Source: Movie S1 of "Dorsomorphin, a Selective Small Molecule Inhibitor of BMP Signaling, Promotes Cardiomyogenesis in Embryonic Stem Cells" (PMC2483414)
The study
The authors treat mouse embryonic stem (ES) cells with dorsomorphin, a small molecule inhibitor of BMP signalling (it blocks BMP type I receptors), let them differentiate as embryoid bodies, and ask how this affects which cell types form.

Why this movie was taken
It shows living dorsomorphin-treated cells at day 12 of differentiation. The cells are the CGR8 mouse ES line carrying DsRed-Nuc, a red fluorescent protein with a nuclear localisation signal, under the alpha-myosin heavy chain (α-MHC) promoter, so red marks nuclei of cells in which this cardiac promoter is active. Cells without the reporter active are not visible. The text cites the movie with 2 µM dorsomorphin given from day -3 to day 2; the caption does not give the treatment window. Single panel, red fluorescence only, no untreated control in the frame. No clock or scale bar is visible, and frame interval and magnification are not stated. The file has 336 frames, about 197 of them distinct.

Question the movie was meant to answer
Where are the reporter-positive cells in this culture, and how do they behave over time?

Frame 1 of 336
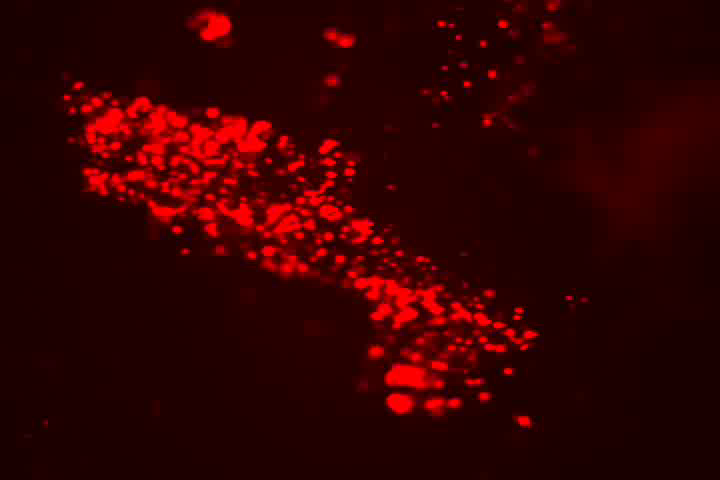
These mouse ES cells have been differentiating for 12 days, and those that have taken up a cardiac programme report themselves through DsRed-Nuc, because the α-MHC promoter driving it is normally active in cardiomyocytes, where it supplies a motor protein of the sarcomere. Several hundred nuclei have the promoter on. Most lie packed in one long, bent band, with smaller groups and single cells apart from it, so the cardiac cells form a local territory rather than being spread evenly. Such clustering could come from local expansion of shared progenitors, from neighbours receiving the same signals, or both; one frame cannot separate these. Where nuclei merge into bright patches the tissue is probably several cells thick, and a faint haze to one side may be more positive cells out of focus.

BMP signalling has stage-dependent roles in heart formation: in other work it is needed for cardiac specification at some steps, yet its inhibition at early stages can favour cardiac fate. Dorsomorphin tests that early step, though without an untreated control this field cannot show enrichment.

In ES cultures, coupled cardiomyocytes usually beat spontaneously. If these do, their nuclei should shift together and return, rhythmically; this still frame cannot yet show it.

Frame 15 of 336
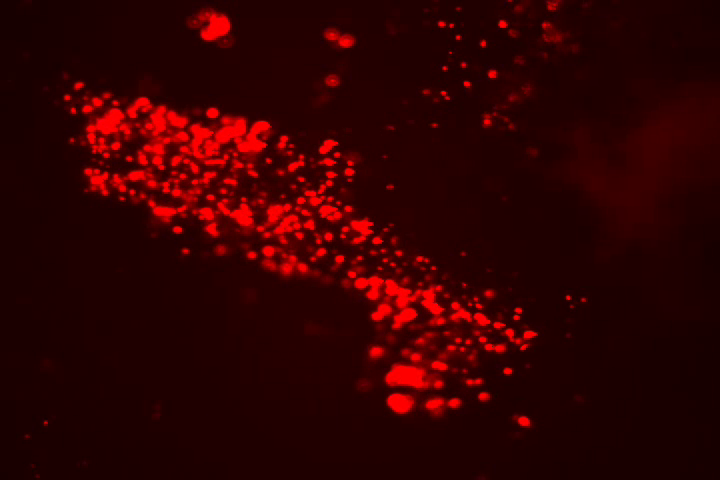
The cardiac cells contract together and then relax. Nuclei near the two ends of the main band are drawn inward, toward each other, starting by frame 3 and peaking by about frames 5-6, while some between them barely move. By frame 15 they are back almost where they started. Opposite movement at the two ends means the tissue itself shortens, which stage drift cannot explain. The inward pull is quicker than the return, as expected for a twitch, although the frame interval is unknown.

DsRed-Nuc marks only nuclei, so they act as passive tracers of sarcomeres shortening around them. Movement across the whole band suggests electrical coupling, probably through gap junctions, with calcium release triggering each contraction. The scattered group above the band moves too, and slightly ahead of it: its nearer cells have gone about 70% of their distance at frames 3-4, when the band's ends have gone under half. The small group beside the band's far end is pulled in with that end, whereas the separate cluster and pair shift only about a tenth to a seventh as far as the ends.

One cycle does not yet establish a rhythm. The crisper nuclei reflect less compression, not new promoter activity.

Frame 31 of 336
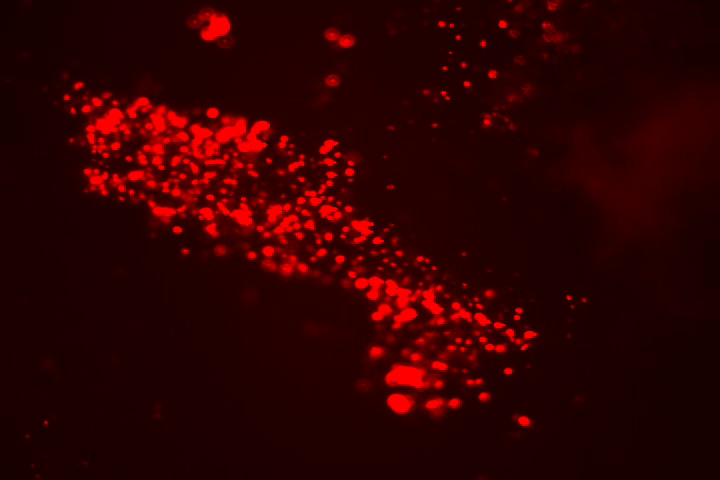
The cardiac tissue is at rest between contractions. From frame 15 to frame 31 the nuclei at both ends of the band, and the small group beside its far end, hold their positions to within the slight jitter between frames, with no inward pull like that of the first twitch. The band therefore relaxed fully and stayed relaxed for at least as many frames as that contraction and recovery took, although repeated frames make the true duration uncertain.

During such a pause, cardiomyocytes normally keep cytosolic calcium low by pumping it back into the sarcoplasmic reticulum and out of the cell, so their sarcomeres stay slack. If this tissue is self-pacing, some of its cells are probably depolarising slowly toward the next threshold, which a nuclear reporter cannot show. The stillness fits separate beats with a resting phase rather than sustained contracture, but only a second contraction would establish a rhythm.

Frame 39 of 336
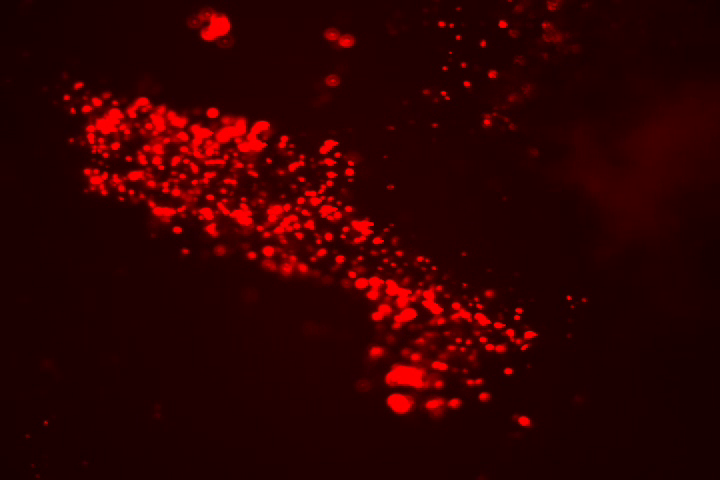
The cardiac tissue is still resting. From frame 31 to frame 39, nuclei throughout the band keep their places to within frame-to-frame jitter, so the pause now outlasts the earlier contraction and recovery in frame count, though not yet in measurable time.

No part of the band twitches alone during this pause, nor do the separate clusters and single positive cells show their own beats. Quiet across the whole band fits cells that fire together and wait for a shared trigger, but a resting tissue cannot prove coupling. The isolated cells may be immature, electrically quiet or simply between beats: an active α-MHC promoter shows cardiac gene expression, not that a cell is contracting. The steady DsRed-Nuc pattern is expected, since reporter protein accumulates and decays far more slowly than a heartbeat.

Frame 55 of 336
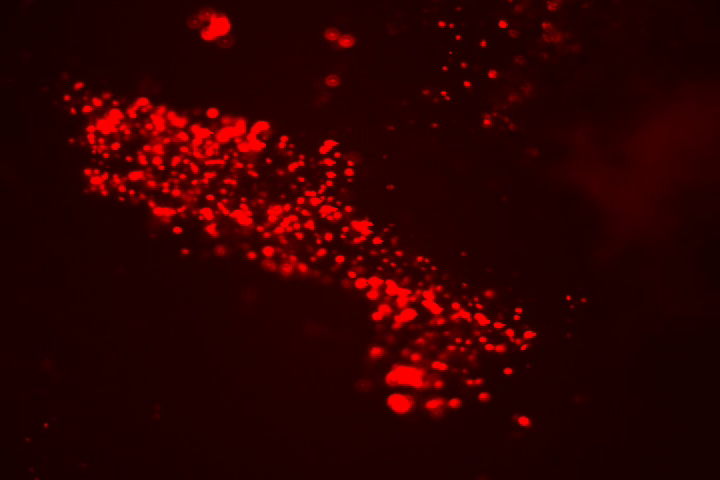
The cardiac tissue fires a second contraction, ending the pause. Nuclei rest through frame 40, and by frames 41-42 the band's ends have begun to converge, having gone roughly a fifth to a third of their distance. By frame 44 they are near peak, and the small group beside the far end has moved with them. About half the displacement remains at frame 47 and about a sixth at frame 50.

The scattered group above the band again leads: at frames 41-42 its nearer cells are already more than halfway to their peak, and by frame 45 they are well into relaxation while the band is still shortened. The beat therefore probably reaches that group, or unlabelled tissue around it, before the band's ends. Within the band, the broad end starts a little ahead of the far end. The separate cluster and pair shift slightly and return.

Two similar twitches separated by rest support repeated, probably spontaneous beating, but one interval cannot show that it is regular. The fast pull and slower return fit rapid calcium release followed by slower calcium removal and cross-bridge detachment, with elastic recoil of the stretched surroundings probably helping to restore length. By frame 55 the band is resting again.

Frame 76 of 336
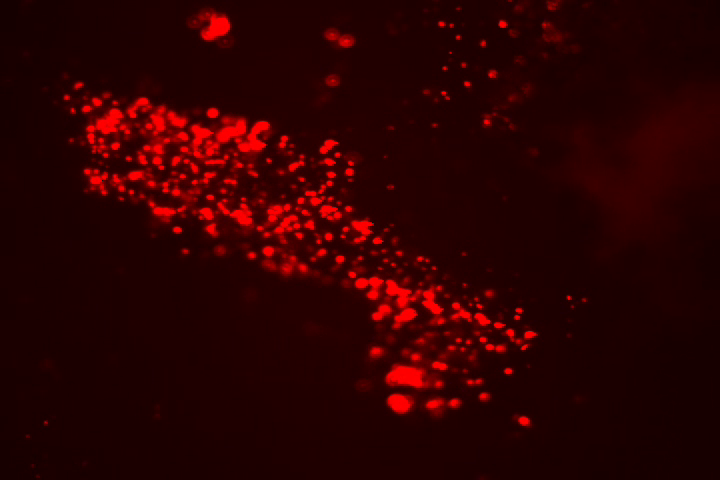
The cardiac tissue is back at rest and stays there throughout this interval. Nuclei at both ends of the band, and in the small group beside its far end, keep their places to within jitter from frame 55 to frame 76. The sampled frames are closer together than the second twitch was long, so a similar full-sized beat is unlikely to have been missed.

The band has now been quiet for roughly as many frames as it was between the first two contractions. If a steady pacemaker drives it, the next beat should come soon, so its timing will test regularity, within the limits of the repeated frames. The nuclei have also settled into the same arrangement as before the second beat, so the shortening was reversible: cells were pulled and released without visibly changing neighbours or migrating. Attachments between cells and to the matrix probably store some of that strain and help to restore the resting shape.

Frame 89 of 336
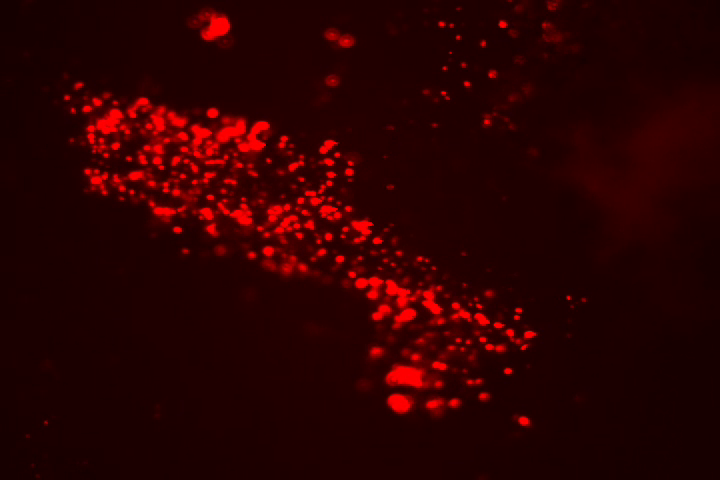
The cardiac tissue contracts a third time, close to when a steady pacemaker would predict. By frame 77 the nuclei at the two ends of the band have moved most of the way toward each other. About a third of the displacement has been recovered at frame 80 and about nine-tenths by frame 83, and the band then rests through frame 89. This beat looks shorter than the first two, probably because an image near its peak is missing. The second and third beats began about 35 frames apart and the first two about 38, so the beating looks nearly regular. Spontaneously depolarising cells within the tissue probably set this pace.

The nuclei converge on a zone in the broader part of the band that hardly moves. This is where opposing pulls balance, and need not be where excitation starts. At frame 80 the two ends have recovered to the same extent. The scattered group above has by then lost more than four-fifths of its displacement, so it finishes its twitch before the band, as in the earlier beats. The separate cluster and pair make only the same small shift as before.

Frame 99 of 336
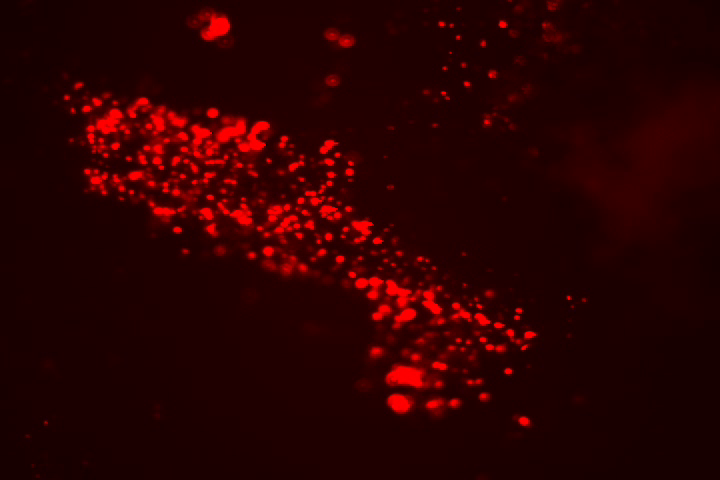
The cardiac tissue rests after its third beat. From frame 89 to frame 99, nuclei at both ends of the band and in the small group beside its far end keep their places to within jitter, and no part of the band twitches early or alone. With beats about 34-38 frames apart, a steady pacemaker would not be expected to fire again until roughly frame 112, so this silence fits the rhythm but does not yet test it.

The absence of an extra or local beat is mildly informative: if several parts of the band were pacing independently, some would probably contract out of turn. One dominant pacemaker region driving coupled neighbours is the simpler reading, although nuclear positions cannot reveal weak contractions or electrical activity without shortening. The band has also come back to the same resting layout after each beat, with no visible build-up of shortening, so relaxation is essentially complete each time.

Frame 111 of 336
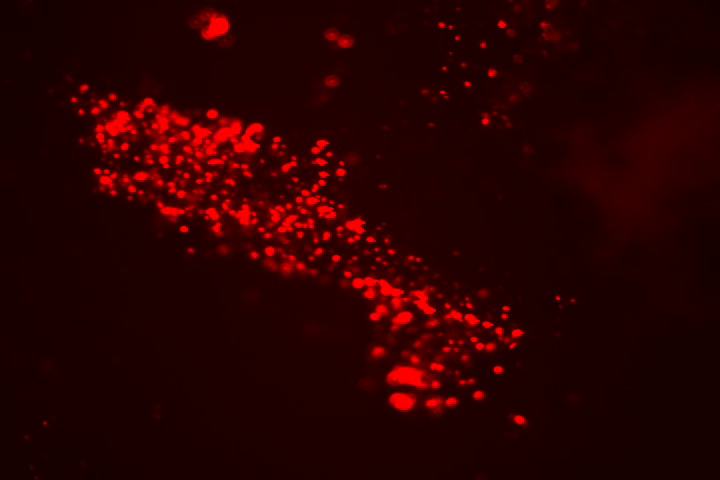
The cardiac tissue fires a fourth contraction and is still shortened at frame 111. The first movement appears at frames 107-108: the scattered group above the band and the separate pair have already gone roughly a fifth to a half of their distance, while the band's ends have gone less than a tenth. By frame 109 both ends have moved toward each other, with little further displacement by frame 111, so this is near peak shortening. The beat begins about 31 frames after the third, a little sooner than predicted. The successive intervals of about 38, 35 and 31 frames hint at a quickening pacemaker, although the image apparently missing from the third beat would shorten the last one by about two frames.

The scattered group contracts in its own right. Around frame 109 its outer cells move several times farther than those on its inner side, some cells approach one another from opposite sides, and several move away from the band. By frame 111 the group has largely relaxed although the band is still short. Passive pulling by the band cannot explain that timing or direction, so labelled or unlabelled contractile cells probably lie there and fire first. The small group beside the far end moves with that end, and the cluster and pair shift only slightly.

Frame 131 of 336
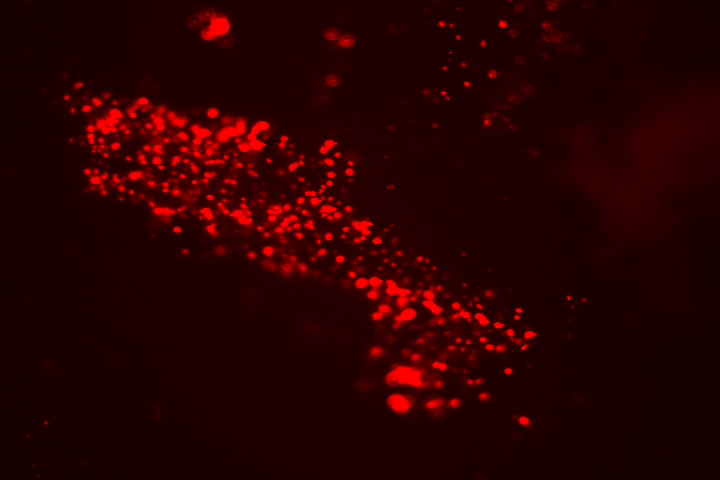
The cardiac tissue relaxes from its fourth beat and then rests. The two ends of the band have each recovered about half their displacement by frame 114 and nearly all of it by frame 118, and they rest through frame 131. The ends return nearly in step.

At frame 111 the band was only about 3-4% shorter from end to end than it is now. In other work, unloaded single cardiomyocytes often shorten by around 10%. The smaller figure probably reflects attachment to the substrate and neighbours, immature or poorly aligned myofibrils, or non-contracting cells in between. Nuclear tracking cannot separate these.

No local or extra twitch breaks the pause. At the recent pace, the next beat should come around frames 139-143; a clearly earlier one would strengthen the hint of quickening.

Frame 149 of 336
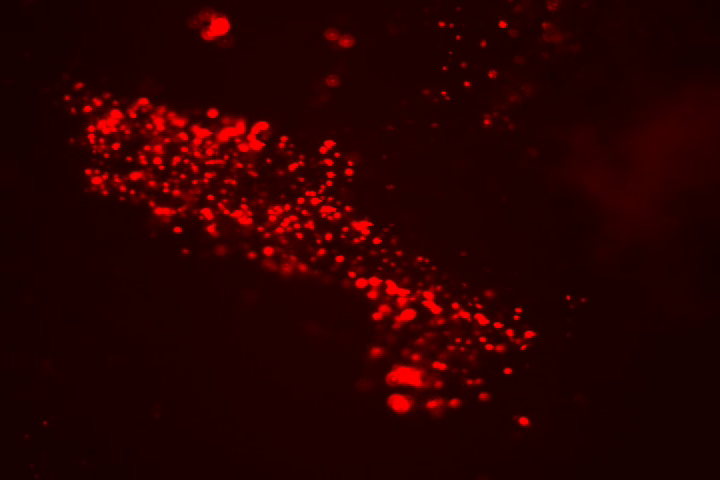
The cardiac tissue fires a fifth beat and relaxes almost fully. The first small movement appears at frames 139-140, again in the scattered group above the band and in the separate pair before the band's ends. By frame 141 both ends of the band, and the small group beside the far end, have been drawn inward, and by frame 149 they are back to within a few per cent of rest.

The beat begins about 32 frames after the fourth. The intervals so far, about 38, 35, 31 and 32 frames, fit a pacemaker that has sped up slightly since the start and then held.

Shortening at frame 143 is again roughly 4% of band length, close to the fourth beat. Similar strength after similar rests suggests that the cells probably reload their sarcoplasmic reticulum with calcium and release a comparable amount each time, with no sign of fatigue.

At frame 146 the two ends have recovered equally, each a little over half. The scattered group is nearly back by then, so its cells relax ahead of the band as well as starting ahead of it. The separate cluster and pair again shift only slightly.

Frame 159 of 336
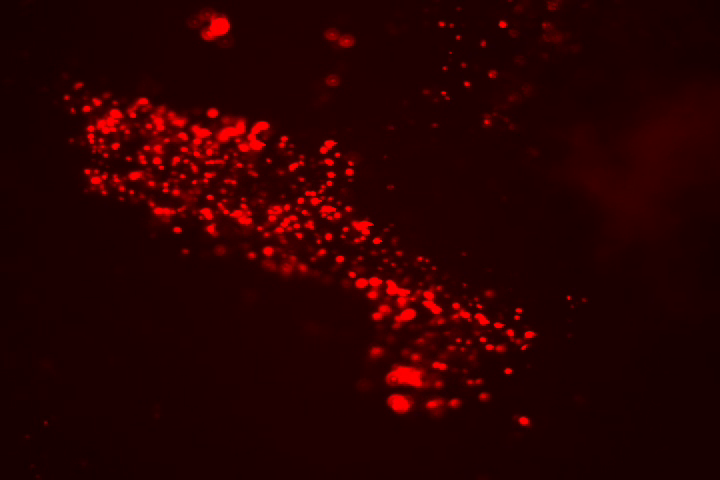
The cardiac tissue completes its recovery from the fifth beat and rests through frame 159. Nuclei in the small group beside the far end settle very slightly outward after frame 149, and those at the broad end do too. The shift is barely above jitter, but its outward direction at both ends fits a slow tail of relaxation, as the last calcium is cleared, the remaining cross-bridges detach and stretched attachments recoil. Relaxation at frame 149 was therefore nearly rather than fully complete.

No part of the band shortens again, and the separate cluster and pair stay still. With the last two intervals near 31-32 frames, the next beat is due around frames 171-173, so this silence is expected and does not test the rhythm further. Membrane potential in the pacing cells is probably already drifting back toward threshold, but DsRed-Nuc reports promoter activity and nuclear position, not voltage or calcium.

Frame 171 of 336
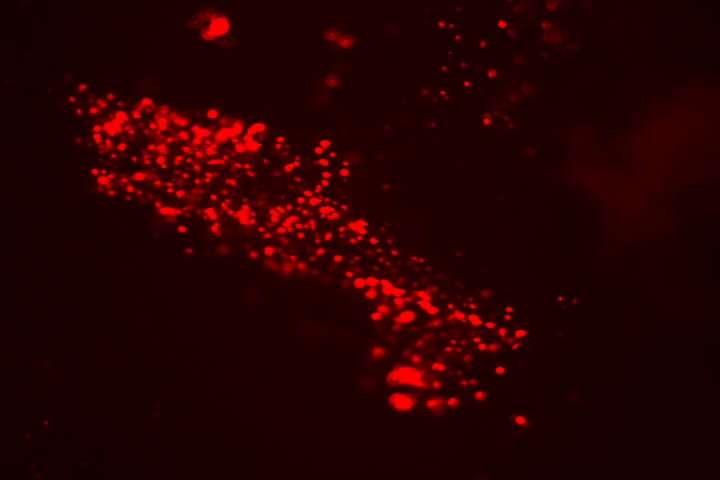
The cardiac tissue fires a sixth contraction, somewhat earlier than I predicted. Nuclei hold their places through frame 166. By frame 167 both ends of the band are moving inward, and they reach their peak at frame 169. At frame 171 about a third of the displacement has already been recovered and the tissue is still nearly 3% shortened.

The scattered group above the band is already near its peak at frame 167, when the band is only about halfway, and has nearly returned by frame 171. The tissue around it therefore fires slightly before the band, and excitation then spreads through the band faster than this sampling can resolve well.

The beat begins about 27 frames after the fifth, against 32 for the interval before it. The pacing cells may have reached threshold sooner, or one or two images may be missing from the rest, as one seems to be from the third beat. Despite the shorter rest, shortening is not weaker, so the cells had probably recovered most of their releasable calcium. The next interval should help separate a single early beat from sustained quickening.

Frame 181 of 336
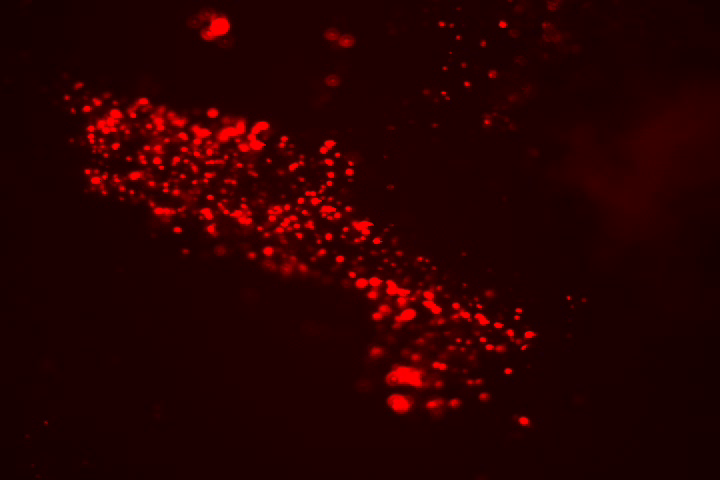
The cardiac tissue relaxes from its early sixth beat and returns to rest. By frame 173 both ends of the band have recovered more than half of the displacement left at frame 171. They are almost home by frame 176, then creep the last small distance and hold still through frame 181. This fast-then-slow return fits the relaxation tail suggested after the fifth beat: calcium is probably pumped away quickly at first, with the last cross-bridges and stretched attachments letting go more slowly.

The two ends recover nearly in step, as in the earlier beats. The whole beat lasted about as many frames as the fourth, and no shortening lingers, so the cells apparently cleared their calcium adequately despite the shorter rest.

A repeat of the last interval would bring the next beat around frames 193-194, whereas a return to the earlier pace points nearer 199.

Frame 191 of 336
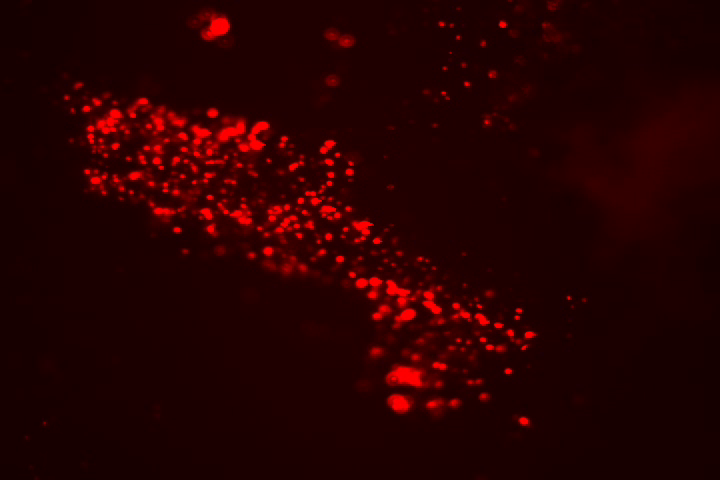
The cardiac tissue stays at rest after its early sixth beat. From frame 181 to frame 191, nuclei at both ends of the band and in the small group beside its far end keep their places to within jitter, and no part of the band twitches alone.

This pause does not yet show whether the pacemaker has quickened. The band has now gone about 24 frames since the sixth beat began, a little less than the whole previous interval of about 27. If the next beat comes near frame 199, the sixth was probably a single early beat, perhaps from pacing cells that reached threshold sooner, or its early timing came from missing images. Resting nuclei cannot distinguish these.

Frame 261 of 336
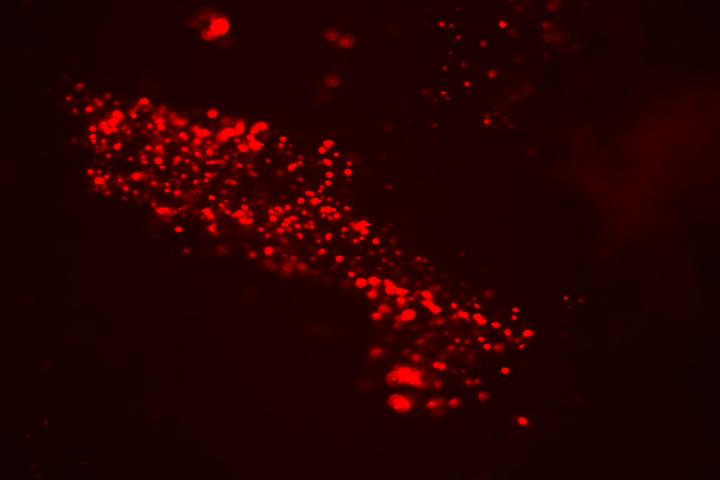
The cardiac tissue is still beating as a unit, with no sign of fatigue, and fires three more times in this interval. Beats begin near frames 197, 227 and 255. The band is about half recovered from the second of these at frame 231, rests from frame 235 through frame 253, and has lost about three-quarters of the third displacement again by frame 261.

The intervals from the sixth beat onward are about 30, 30 and 29 frames, between the early sixth beat's 27 and the earlier 32. The pacing cells have therefore probably settled at a slightly faster rate. Each beat also spans fewer frames than the first ones did, so either the tissue works faster, as warming would make it do, or the images are now spaced more widely in real time.

Shortening at frame 257 is again about 4%, so calcium release and sarcomere force are probably being sustained. In each beat the scattered group above the band moves and relaxes ahead of it, and the separate cluster and pair shift slightly. Between beats the nuclei return to their frame 191 layout, without visible migration or newly positive cells. The dimmer nuclei have faded to about half their early brightness, probably from photobleaching rather than loss of promoter activity.

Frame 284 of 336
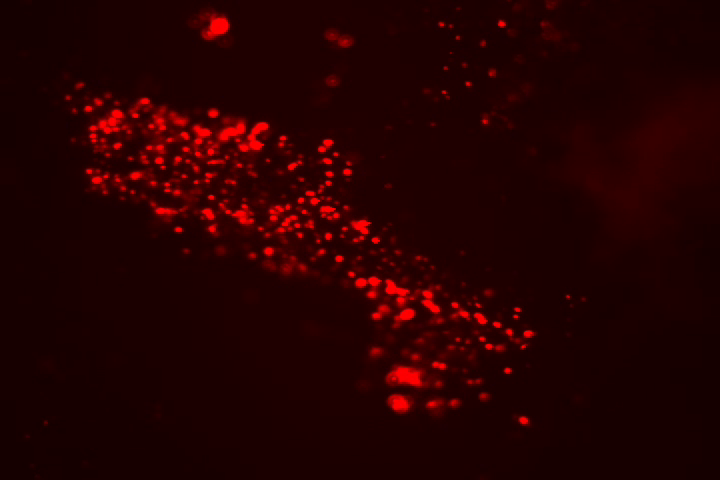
The cardiac tissue finishes relaxing from the beat caught at frame 257, rests, and begins to fire again at the very end of the interval. Nuclei at the broad end and in the small group beside the far end move outward over the last small distance by about frame 265, then hold to within jitter through frame 282. The band regains its usual resting layout, so calcium is probably again being cleared well enough for the sarcomeres to go slack, leaving no lasting shortening.

By frames 283-284 a new beat is under way. The scattered group above the band has gone more than a third of its distance, the broad end about a fifth and the far end about a tenth. This order, seen whenever the start of a beat is caught, suggests that excitation reaches the scattered group first and the band's far end last, although mechanical loading could also delay the ends. The new beat begins about 28 frames after the previous one, so the faster rate is being kept.

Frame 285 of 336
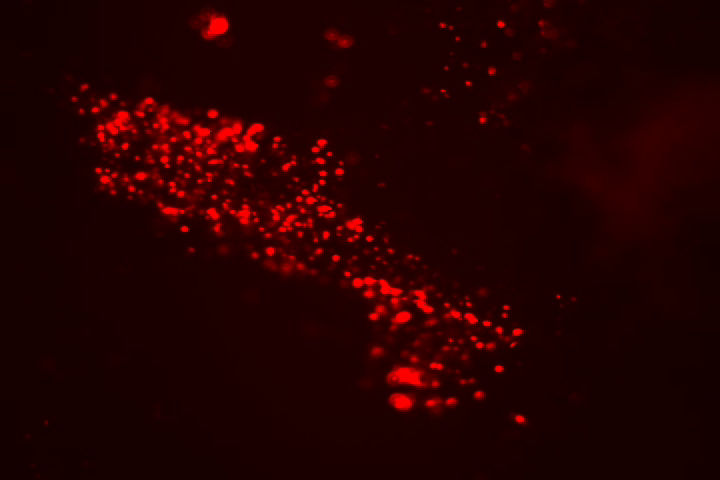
The contraction that began at frames 283-284 comes close to its peak: between frames 284 and 285 both ends of the band and the small group beside the far end complete most of their inward movement. The band becomes about 4% shorter, as in earlier beats, and the upstroke takes about as many images as before.

The beat comes about 28 frames after the previous one, close to the intervals before it. The pacing cells have therefore probably settled slightly faster than the early 32-38 frames.

Nuclei move little in a zone within the broad part of the band and progressively more toward both ends, so sarcomeres probably shorten throughout the tissue rather than one region pulling the rest. The scattered group above the band shortens on itself at the same time, its outermost cells moving about as far as the nuclei near the band's ends. The large bright clump at the lower edge near the far end hardly moves, perhaps because it is anchored or contracts poorly. The separate cluster and pair shift only slightly.

